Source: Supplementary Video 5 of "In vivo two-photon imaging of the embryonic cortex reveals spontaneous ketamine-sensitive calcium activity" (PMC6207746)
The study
The authors use two-photon microscopy to film the cortex of living E14-15 mouse embryos still connected to the anaesthetised mother through the umbilical cord, and ask how calcium activity and cell behaviour there relate to the anaesthetic used.

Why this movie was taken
It is the baseline recording, before any ketamine, of an E14 embryo whose mother is under isoflurane; a companion movie was taken after ketamine. Cells are loaded with the calcium dye Fluo-4AM, injected into the brain ventricle (shown in grey; brightness reflects both dye loading and calcium). Single panel, single focal plane. The legend gives the field as 522×522 µm, but this equals the pixel count, so the scale is uncertain. Methods give acquisition at 1.2 frames per second, playback at 96 fps; no clock is printed, many file frames are repeats, and frames with strong motion were removed. Stacks were Kalman-filtered and registered, so noise level and residual whole-field shifts may be artefacts. The exact mouse cross is not stated.

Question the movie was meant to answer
What, if anything, do the dye-loaded cells do in position and shape during the baseline recording?

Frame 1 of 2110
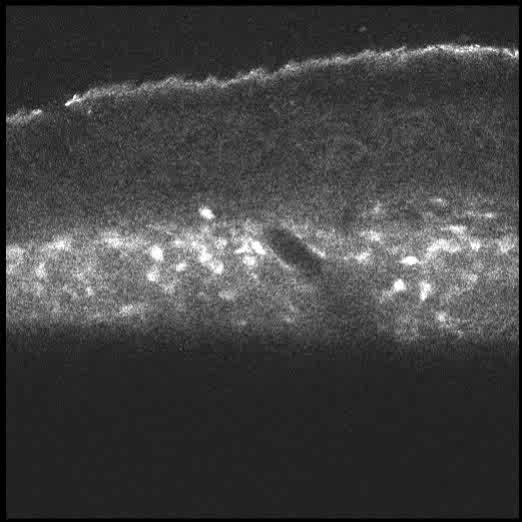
The embryonic cortical wall at E14 is still being built: radial glia divide at the ventricle, their daughters migrate outward as neurons, and interneurons arrive tangentially from the ventral forebrain. In other work, calcium transients in these cells, driven partly by depolarising GABA, glutamate and gap junctions, influence proliferation and migration. This embryo stays on its placental circulation, so maternal isoflurane reaches its brain. The recording asks what loaded cells do in position and shape before ketamine, an NMDA-receptor blocker, is given.

At the start, the loaded cells occupy a discrete band, with bright compact somata scattered among dimmer ones and diffuse signal. In a similar live-embryo preparation, Fluo-4 AM given through the ventricle ended up mainly in Tuj1-positive young neurons of the forming cortical plate (PMC4701926), so many of these somata are probably such neurons. One bright cell lies apart at the band's outer edge, and several beyond the rod-shaped channel look elongated, possibly tangentially oriented. The thin, bright boundary is probably the surface of the head; the thick zone beneath it, with few resolvable cells, probably includes skin, thin skull and meninges, because such embryos are imaged through these layers. The dye-free channel crossing the band is probably a blood vessel. Brightness cannot yet separate high calcium from heavy loading, and a single frame cannot show whether any cell is moving or active.

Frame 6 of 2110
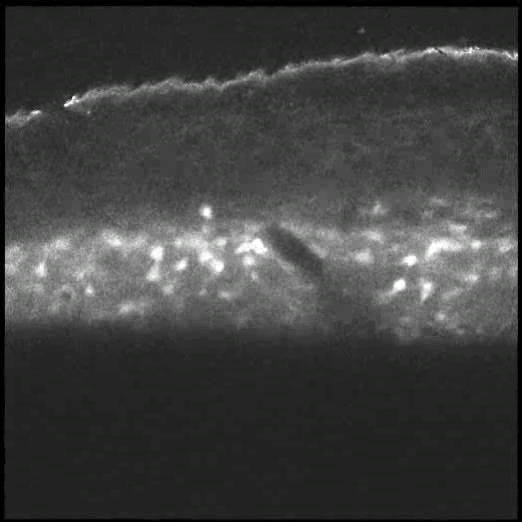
The loaded cells essentially hold their places over this short interval, probably seconds to tens of seconds. The same bright somata keep their arrangement along the band, and the presumed vessel still crosses it. That is expected even if cells are migrating: embryonic cortical neurons and interneurons typically advance about a micrometre per minute or less, too slowly to show here.

Kalman averaging has suppressed the noise, so cell outlines that were already present become readable. A few somata now taper: one draws out toward the presumed outer surface, while another, beyond the vessel, narrows the opposite way. These could be the bases of leading or trailing processes, or of radial fibres, cut by a single focal plane. The isolated cell at the band's edge looks rounder, but this is more likely filtering or residual tissue motion than retraction. No cell shows a convincing calcium transient, and the averaging would blunt brief ones.

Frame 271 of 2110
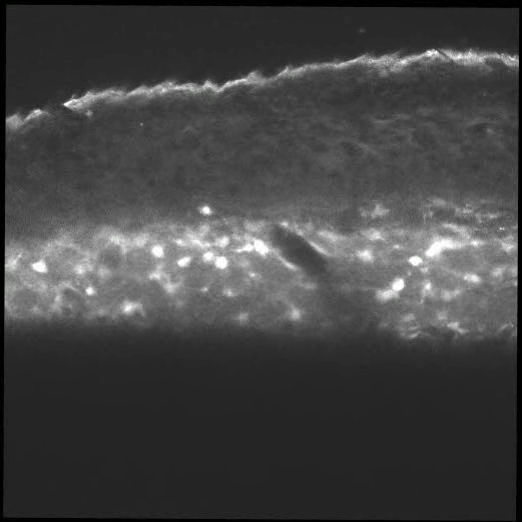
The loaded cells largely keep their arrangement, but the tissue around them is not still. It slips briefly out of the imaged depth several times, blurring the outer strands and the presumed vessel's flanks together and recovering each time. The head surface also creeps inward while deep cells at the band's far end begin to shift outward by a small fraction of a cell diameter. No soma shows clear, directed migration beyond this.

Cell outlines do change. The soma that tapered toward the outer surface becomes compact, and the tapered cell beyond the vessel shrinks to a dim remnant. Below the cluster, a thin strand, possibly a process, becomes visible and then fades. These could be process retractions, but round unlabelled profiles and another bright spot deep in the band also emerge, and details sharpen in the outer zone. Such widespread change fits a slow shift in the imaged plane, combined with averaging, better than coordinated remodelling. The earlier tapers are therefore weak evidence for migratory polarity.

Several somata remain bright throughout, suggesting heavy loading or sustained calcium rather than brief transients; the dye alone cannot distinguish these. A bright line now flanks the vessel, perhaps its wall or an adjacent cell process.

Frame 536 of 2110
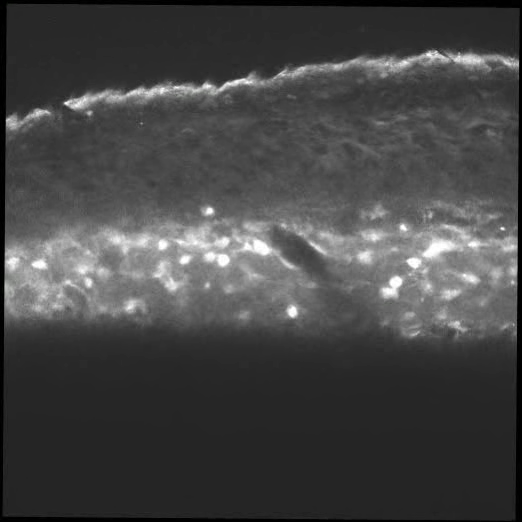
Individual loaded cells now shift relative to the tissue around them. The bright soma on the near side of the cluster beside the presumed vessel creeps toward the outer zone and slightly toward its neighbours by somewhat more than a cell radius, stretching midway and then becoming smaller. A small round soma at the band's far end does something similar: it holds still early, dims, then reappears about two-thirds of a cell diameter further outward, while the nearest loaded cells barely move. Short translocations by migrating neurons would look like this, but its step spans a brief slip of the tissue, so a different cell entering the plane is not excluded.

The head surface creeps inward while the deep part of the band moves outward, so the tissue is slowly being compressed or tilted. That explains part of any outward drift, but the two somata move more than their surroundings. The isolated cell edges sideways.

Deep in the band below the vessel, a faint soma brightens early and stays bright; late on, another appears gradually beyond the vessel, just outside the band's outer edge. Such lasting gains fit cells entering the focal plane or sustained calcium elevation better than brief transients. Uncertain timing and scale prevent a reliable speed estimate.

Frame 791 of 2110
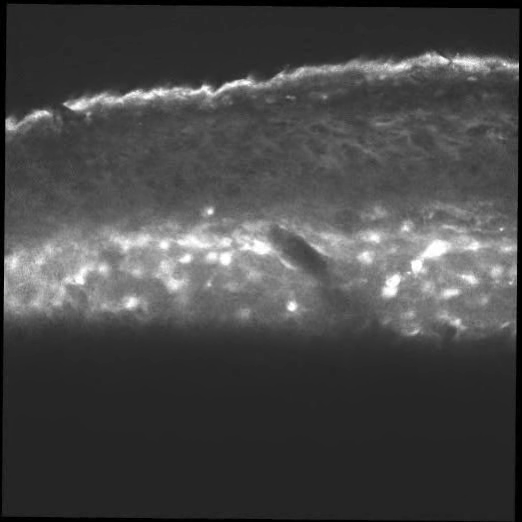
Small, local cell displacements continue, against a tissue that keeps deforming. The small far-end soma takes a second step early in the interval, outward and along the band by about two-thirds of a cell diameter, dimming, then stretching briefly before rounding up against a neighbour. Nearby somata hardly move. Step and pause is how neurons translocate, making it the best migration candidate so far, although a brief slip in depth again overlaps the step.

The deep soma below the vessel shifts toward the outer zone by about half a cell diameter, mostly early. Other deep cells move the same way by up to half as much while the head surface edges inward, so compression or tilt explains part of this. The cluster beside the vessel keeps its arrangement, so its earlier creeping soma does not show sustained migration.

Beyond the vessel, one soma changes from flattened to elongated, pointing deeper, and touches or overlaps a larger bright neighbour, while two close cells lose their clear separation. Shape change, contact or altered focus could produce this. At the far end of the band, another bright soma fades gradually as its surroundings blur, favouring loss of focus over a calcium decline. No clear, brief calcium transient is visible.

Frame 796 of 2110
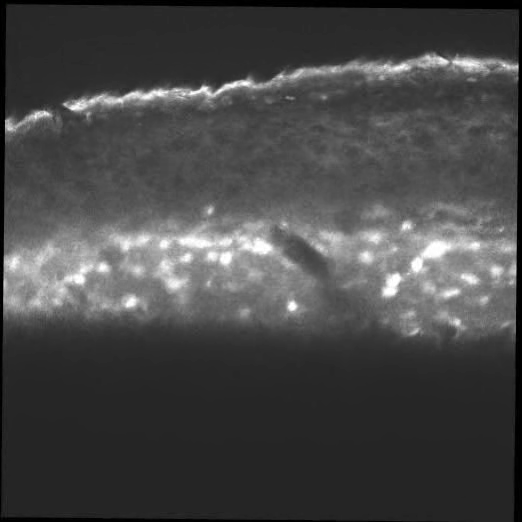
The loaded cells keep their positions, and what changes is probably the slice of tissue being sampled. Several structures change together within these few frames: the thin strands in the outer zone fade, the bright lines flanking the presumed vessel nearly disappear, and the isolated cell dims. Meanwhile, somata at the opposite end of the band sharpen, and a small soma beyond the vessel, near the band's outer edge, becomes rounder and brighter. Gains and losses this scattered fit a small tilt or depth shift of the embryo, perhaps across removed frames, better than process retraction or a calcium event shared by the cells.

The sharper somata strengthen the earlier view that fading at that end was loss of focus. The large bright soma and its neighbour still touch or overlap, but their apparent bridge is less smooth, which weakens the case for an extending process. The deep soma below the vessel stays put, so its earlier displacement has not resumed.

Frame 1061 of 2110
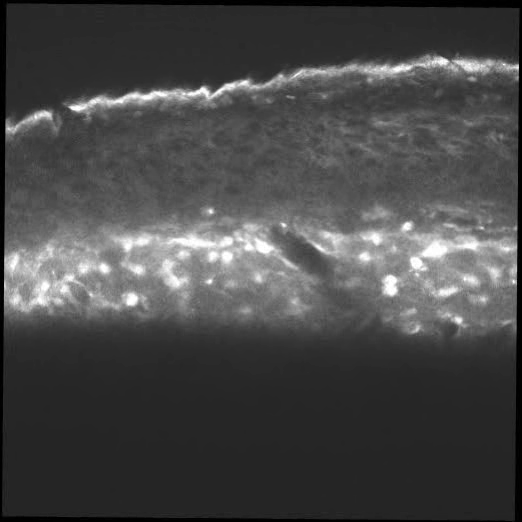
The soma touching the large bright one beyond the vessel probably begins to send out a short process. A thin spike pointing deeper appears beneath it, and by the end of the interval a small bright knob lies just below the soma. The change develops across several separate slips of the tissue, so it is harder to dismiss as focus than the reversible tapers, but a second small profile coming into the plane remains possible. Contact with the larger neighbour stays uncertain.

Most of the population holds its arrangement: the isolated cell, the cluster beside the presumed vessel and the vessel itself keep their places. The deep part of the band continues its slow outward drift, so the deep soma below the vessel moves slightly with it while bright, then fades to a diffuse patch, mostly in the second half. Its brightness was therefore long-lasting but not permanent. The soma may have left the focal plane, or its calcium may have fallen slowly; the dye cannot separate these.

The two paired somata beyond the vessel become rounder. Outer-zone strands and lines flanking the vessel return early, then are lost and regained several more times, which shows repeated small shifts rather than lasting retraction. Noise rises midway where the averaging restarts, without changing the cells.

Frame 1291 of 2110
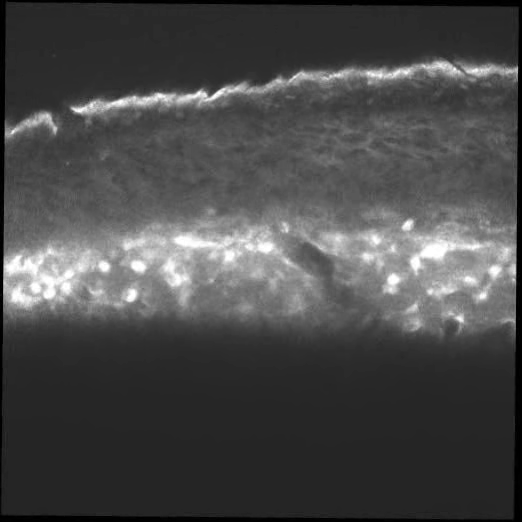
The soma beside the large bright one continues to change shape: the knob beneath it becomes connected by a neck, and by the end the soma tapers into a short stalk pointing deeper. This builds up progressively through several tissue slips, so real process growth is more likely here than elsewhere, though overlapping cells are not excluded. The soma and its large neighbour now look joined.

The tissue slips between depths repeatedly. One slip late in the interval leaves a lasting offset, and the last frame falls within another, when the presumed vessel's unlabelled channel shortens and its flanking lines fade as if cut at another level. The isolated cell on the near side, already dimming, is nearly gone by then, while the pair beside the cluster blurs.

At the band's far end, several round somata become bright and sharp beside the outlined dark oval. They emerge gradually and stay, mostly before the late offset, so they need not be products of that slip; slow drift of the plane, arrival of cells or slow calcium rise could all contribute. No brief calcium transient can be separated from these changes.

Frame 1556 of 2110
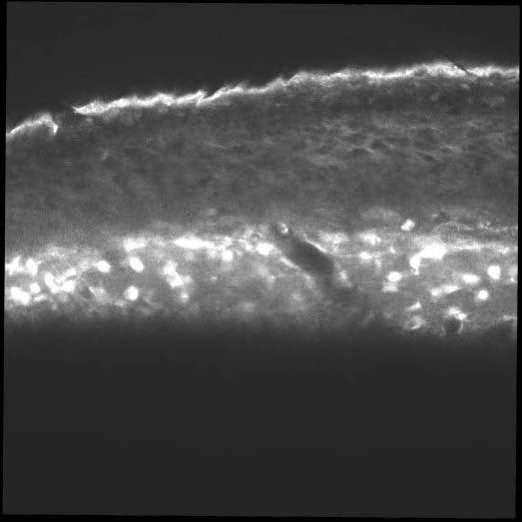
A local calcium rise probably occurs late in this interval. A patch at the band's outer edge, between the far-end trio of round somata and the vessel, brightens within a small number of frames, first at one spot and then over an area of about ten somata toward the vessel, and has nearly faded by the end. Neighbouring somata keep their outlines, no tissue slip accompanies the rise, and the outer strands and vessel stay sharp, so refocusing explains it poorly. A nearby soma slowly elongates over the interval, but this starts before the flare.

One loaded cell also moves on its own. The middle member of the trio shifts outward and toward the vessel by a little over half a cell diameter, mostly in the first half, while its immediate neighbours barely move. It comes to abut the soma just outside it, so the pair looks like one elongated body, and it dims somewhat. A short soma translocation would look like this, and the gradual course argues against a single focal jump.

The soma beside the large bright one now carries a stalk with a bright terminal knob, further favouring a real process. The rest of the population shows no sustained migration.

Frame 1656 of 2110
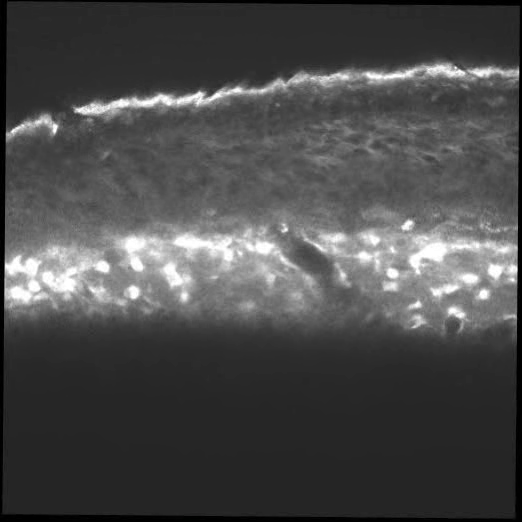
The same local group of cells at the band's outer edge probably undergoes a second calcium rise. The patch that flared late in the previous interval brightens again with almost the same outline, again starting at one spot and spreading toward the vessel over about ten soma areas within several frames, then fades more slowly, leaving a compact bright spot. The rise is separate from the tissue slip earlier in the interval, and neighbouring somata and the presumed vessel keep their positions and outlines. A repeatable footprint and a fast rise with slower decay fit recurrent calcium activity in a few cells, coupled by gap junctions or released transmitter, or in one cell with extended processes. Scattered light could enlarge the patch, and the brightest somata nearby are too close to saturation to show whether they take part.

The middle trio member keeps travelling slowly toward the vessel. It loses contact with the soma outside it, which rounds up, and starts to merge visually with the trio member on the vessel side. Continued soma movement is plausible, but overlap prevents a clean track. The wider population shows no sustained migration, and the flare triggers no obvious movement.

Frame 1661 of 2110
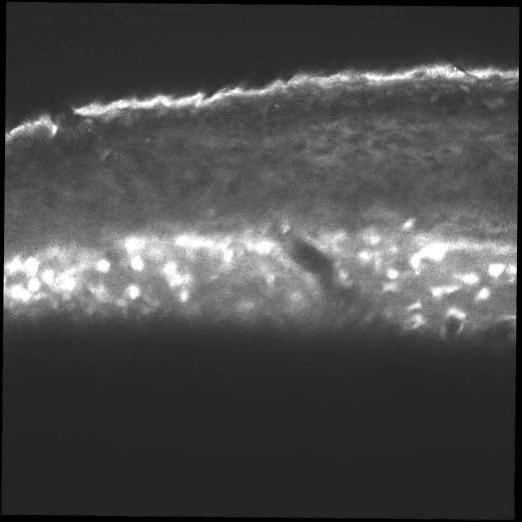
The loaded cells keep their places, and the tissue has probably slipped slightly in depth again rather than the cells remodelling. Within these few frames, the thin strands in the outer zone lose definition and the bright lines flanking the presumed vessel fade, while its unlabelled channel looks shorter at its outer end. The streak beside the vessel's deeper end gives way to a rounder spot, and the isolated cell just outside the band beyond the vessel, a different cell from the isolated one at the start, becomes narrower and more oblique. Process retraction or vessel constriction is unlikely to alter such separate structures together, and the same combination has reversed many times before.

That cell's new taper is therefore poor evidence that it is becoming polarised for migration. The large bright soma and its neighbour remain joined or overlapping despite this shift, and the neighbour keeps its short process. A faint round soma becomes clearer deep in the band near the vessel, more likely through refocusing than a calcium rise. No soma shows directed advance.

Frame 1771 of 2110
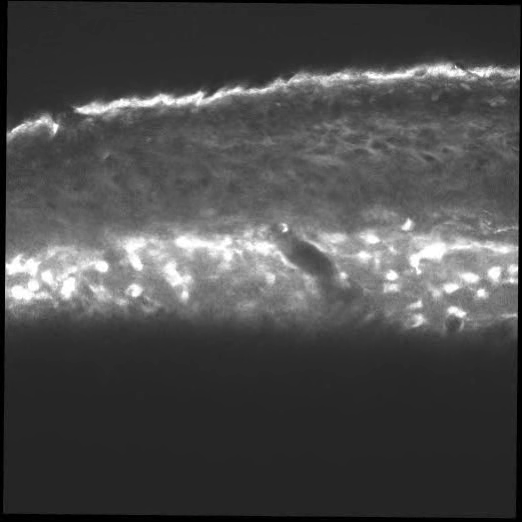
The tissue probably returns to its earlier imaging depth while most loaded cells keep their places. Early on, the outer-zone strands and the presumed vessel's flanks sharpen, then largely persist. A compact bright spot at the vessel's outer end also becomes distinct, and the isolated cell beyond the vessel loses its narrow, oblique shape. This joint recovery supports my view that their previous loss was a focal shift, not process retraction, vessel constriction or polarisation for migration.

At the band's far end, one change does not reverse. The middle member of the trio leaves a clear gap where it had been, and the trio member on the vessel side becomes larger and elongated. The moving soma has probably come to lie against or over its neighbour, or has dropped out of the plane.

The faint round soma deep in the band near the vessel becomes diffuse again, so its brief clarity is better explained by focus than by calcium. On the near side of the vessel, a round soma now looks drawn out toward the patch that flared, while beyond the vessel an elongated soma becomes compact. These could include real remodelling, but neither cell travels clearly. No distinct calcium flare recurs.

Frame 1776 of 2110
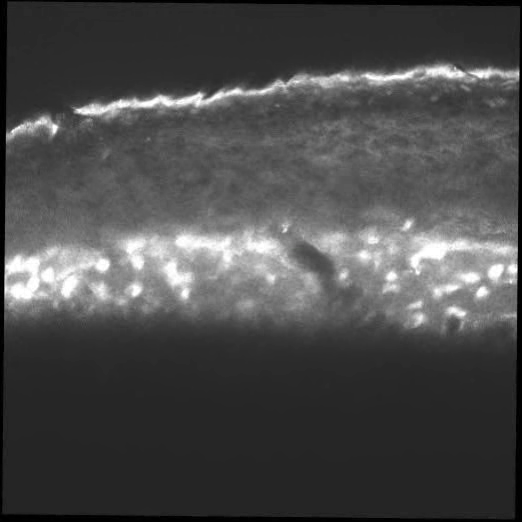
The loaded cells stay put, but the tissue has probably slipped in depth again, abruptly within these few frames. The outer-zone strands blur, the presumed vessel's flanks fade as its channel shortens at the outer end, and the isolated cell beyond the vessel dims and narrows obliquely. The faint round soma deep in the band near the vessel becomes clearer again. Because this nearly repeats the earlier combination, the embryo probably shifts between similar depths, perhaps with a small movement lost among removed frames.

The two shape changes I allowed might be remodelling now reverse together: the drawn-out soma on the near side of the vessel rounds up and separates from its neighbour, while the compact one beyond the vessel lengthens. That makes focus the better explanation for both. At the far end, a thin strand beside a round soma becomes clearer, probably an existing process brought into focus rather than new growth. Nothing indicates directed migration or a distinct calcium flare.

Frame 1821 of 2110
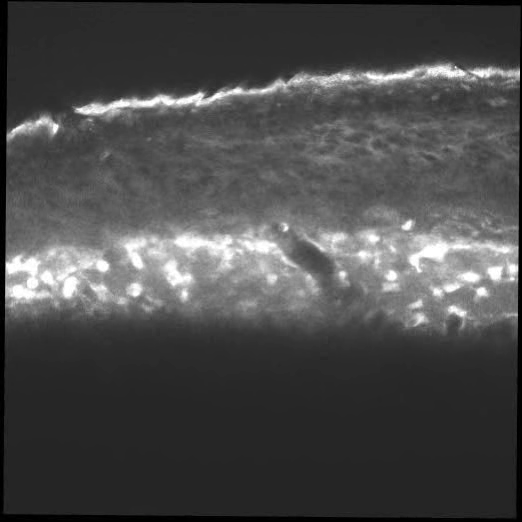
The loaded cells hold their places while the tissue probably settles back into its earlier imaging depth. Outer-zone strands sharpen mostly in the first half and then persist, and the presumed vessel regains its flanks as its unlabelled channel lengthens toward the bright spot at its outer end. The isolated cell beyond the vessel becomes more compact again. This repeated loss and recovery, abrupt then gradual, again argues against process retraction or vessel constriction; recursive averaging probably makes the recovery look more gradual than it was.

On the near side of the vessel, a soma again looks drawn out toward its outer neighbour, while beyond the vessel an elongated profile resolves into compact spots. At the far end, an elongated soma rounds up and separates from its neighbour, so elongation there is also weak evidence for migration. The soma joined to the large bright one keeps its short hook pointing deeper through both views, as expected of the process that grew there, though it may be overlapping cells. No soma clearly advances, and no calcium flare recurs.

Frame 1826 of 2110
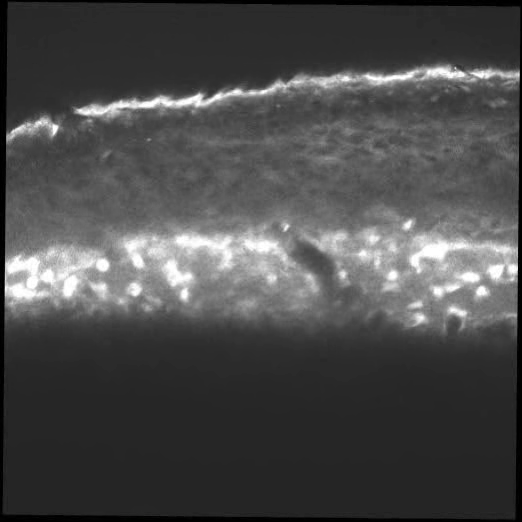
The loaded cells stay in place, while the sampled slice has probably slipped in depth once more, abruptly at the start of this interval. The outer-zone strands blur, the presumed vessel's flanks fade as its channel shortens at the outer end, and the isolated cell beyond the vessel narrows obliquely. The spot at the vessel's outer end slims in much the same way, which is unlikely if each cell were polarising independently.

Near the deep edge beyond the vessel, a dark, unlabelled profile becomes better outlined as other structures soften, favouring a small tilt or depth shift over uniform blurring. Background noise does not rise, so a restart of the averaging is not the cause.

The hooked soma keeps its hook, though the tip becomes blunter and shorter. It remains a candidate process, but this is not good evidence of retraction. No soma advances, and no distinct calcium flare appears.

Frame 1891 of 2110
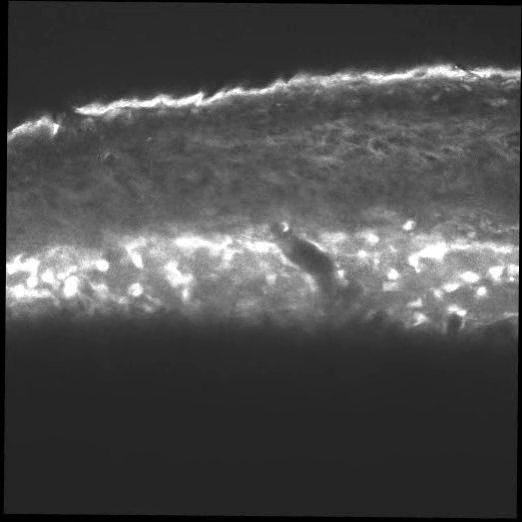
The loaded cells keep their places while the embryo probably drifts back toward its earlier imaging depth. The outer-zone strands and the presumed vessel's flanks sharpen gradually over the first half and then persist, whereas the isolated cell beyond the vessel loses its oblique shape mainly toward the end. These separate structures recover in sequence, which fits a slow tilt or depth drift better than cells remodelling together, although recursive averaging could also sharpen them progressively.

On the near side of the vessel, the same soma again appears drawn out toward its outer neighbour. At the far end, the elongated soma again rounds up while another profile becomes clearer beside it. Shapes that return this reproducibly show how the plane cuts the cells, not repeated extension and retraction.

The hooked soma keeps its hook throughout, so its shortening has not progressed; it may be a stable process or overlapping cells. No soma clearly advances, and no distinct calcium flare recurs.

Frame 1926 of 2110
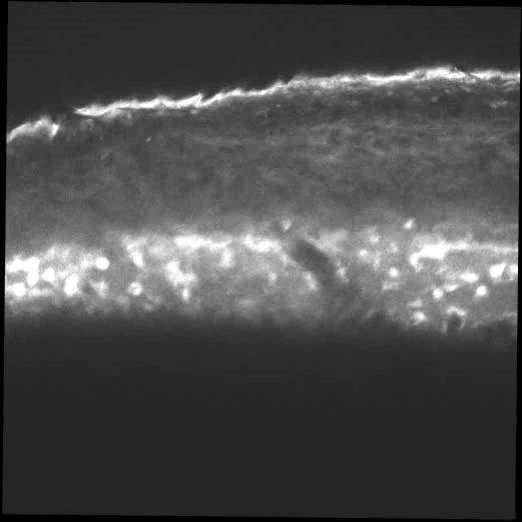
The loaded cells keep their places while the embryo probably rocks twice between neighbouring depths. The outer-zone strands first soften partly and the isolated cell beyond the vessel slims. Both recover around mid-interval and hold, then the strands and the presumed vessel's flanks fade abruptly at the end, as its channel shortens at the outer end. That second change coincides with a restart of the averaging, marked by fresh noise across the field, so part of the lost definition is not biological; the shortened channel still indicates another depth. Maternal breathing or embryonic movement could drive such shifts, but with frames removed I cannot tell which.

Beyond the vessel, one compact soma again lengthens, a neighbouring profile fades and a round soma emerges close by. This familiar combination fits a changed slice better than cells trading places or remodelling.

The hooked soma keeps its place and its hook through both shifts, so it probably spans both depths, as a real process or overlapping cells. No soma advances, and no distinct calcium flare appears.

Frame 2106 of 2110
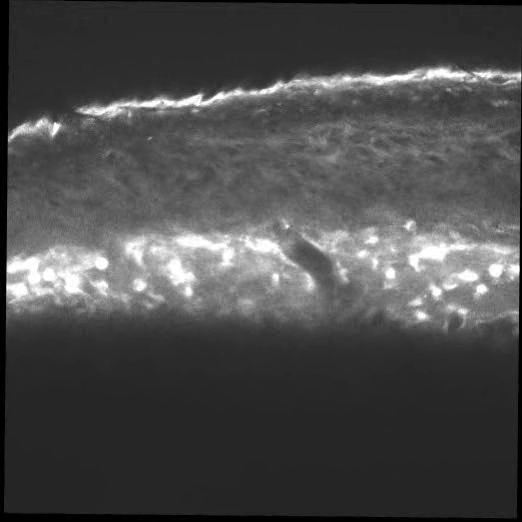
The tissue does not come to rest. It settles back toward its earlier imaging depth, but the outer-zone strands and the presumed vessel's flanks are lost together and regained three more times, the last shortly before the end. The loaded cells nevertheless return to the same arrangement after each slip, so no soma clearly advances here, while the deep part of the band continues its slow outward drift. Slow movement, especially out of the plane, could still be missed.

The isolated cell beyond the vessel widens and shows a dimmer centre, perhaps a dye-poor nucleus or two overlapping profiles. On its side of the vessel, an elongated soma again rounds up, most likely because it is cut at a different level. The hooked soma persists, with a shorter, blunter hook than at its fullest.

No distinct calcium flare recurs, so the repeated flare at one patch of the outer edge remains the best candidate. Overall, under maternal isoflurane many somata keep their neighbours over short intervals, a few shift by about a cell radius to a diameter, and one appears to extend a lasting process, while the tissue itself slips and deforms. Sustained, directed migration of any one cell is not established.

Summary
At E14 the cortical wall is being built by radial glia and migrating neurons. In other work, calcium signals influence that migration. Here the placenta-connected embryo shows Fluo-4-loaded somata, probably mostly young cortical-plate neurons (as found in a similar preparation, PMC4701926), in a band crossed by a presumed vessel. Two tissue movements run throughout. Brief slips in depth, 34 of them from about frame 93 to 2061, blur the field and reverse. Meanwhile the head surface creeps inward and the deep band outward, each by roughly one to two soma diameters, while the zone between stays nearly still. The deep band also drifts outward in the post-ketamine companion movie, so this drift is probably not active migration. Against this background, a few somata shift on their own, one extends a short process (about 900–1500), and one patch at the band's outer edge flares twice (about 1521 and 1609). Elapsed time is uncertain because frames are repeated and removed.

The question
The movie answers this partly. Several somata move more than their neighbours: one beside the vessel by over a cell radius (271–536); a small far-end soma in two steps totalling more than a cell diameter (about 361–445 and 541–625); and the middle of a far-end trio by over half a diameter (1285–1556), before it merges visually with a neighbour by about 1717. A deep soma's outward shift by 791 is partly tissue drift. These fit stepwise motility at baseline, but slips overlap the far-end steps, so cells entering and leaving the plane are not excluded. Most shape changes reverse with each slip and are weak evidence of remodelling; the process is the exception. I could not follow sustained, directed migration of any one cell, and this movie alone says nothing about ketamine.

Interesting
First, the patch between the trio and the vessel flares twice with nearly the same outline, rising fast, fading more slowly and covering about ten soma areas. Neither rise coincides with a tissue slip. It could be calcium shared by a few coupled cells, or one cell with extended processes and scattered light. Confidence is moderate to high that it is calcium, low on how many cells. Unaveraged recording with a calcium-insensitive second dye, then gap-junction or NMDA-receptor block, would test this.

Second, the soma beside the large bright one changes from flattened to elongated, grows a thin stalk with a terminal knob between about 900 and 1500, and keeps a shorter hook to 2106. Its gradual growth through many slips favours a real process over focus. Confidence is moderate; overlapping cells remain possible, and the cell's identity is unknown. Sparse membrane labelling with fast z-stacks would decide.

Third, a round, dye-free profile with a bright rim emerges at the band's deep edge beyond the vessel from about 660 and persists. It could be a vessel in cross-section or an unloaded cell. The presumed vessel's similarly bright flanks favour a vessel, with low confidence. An intravascular dye and an endothelial or pericyte reporter would tell.

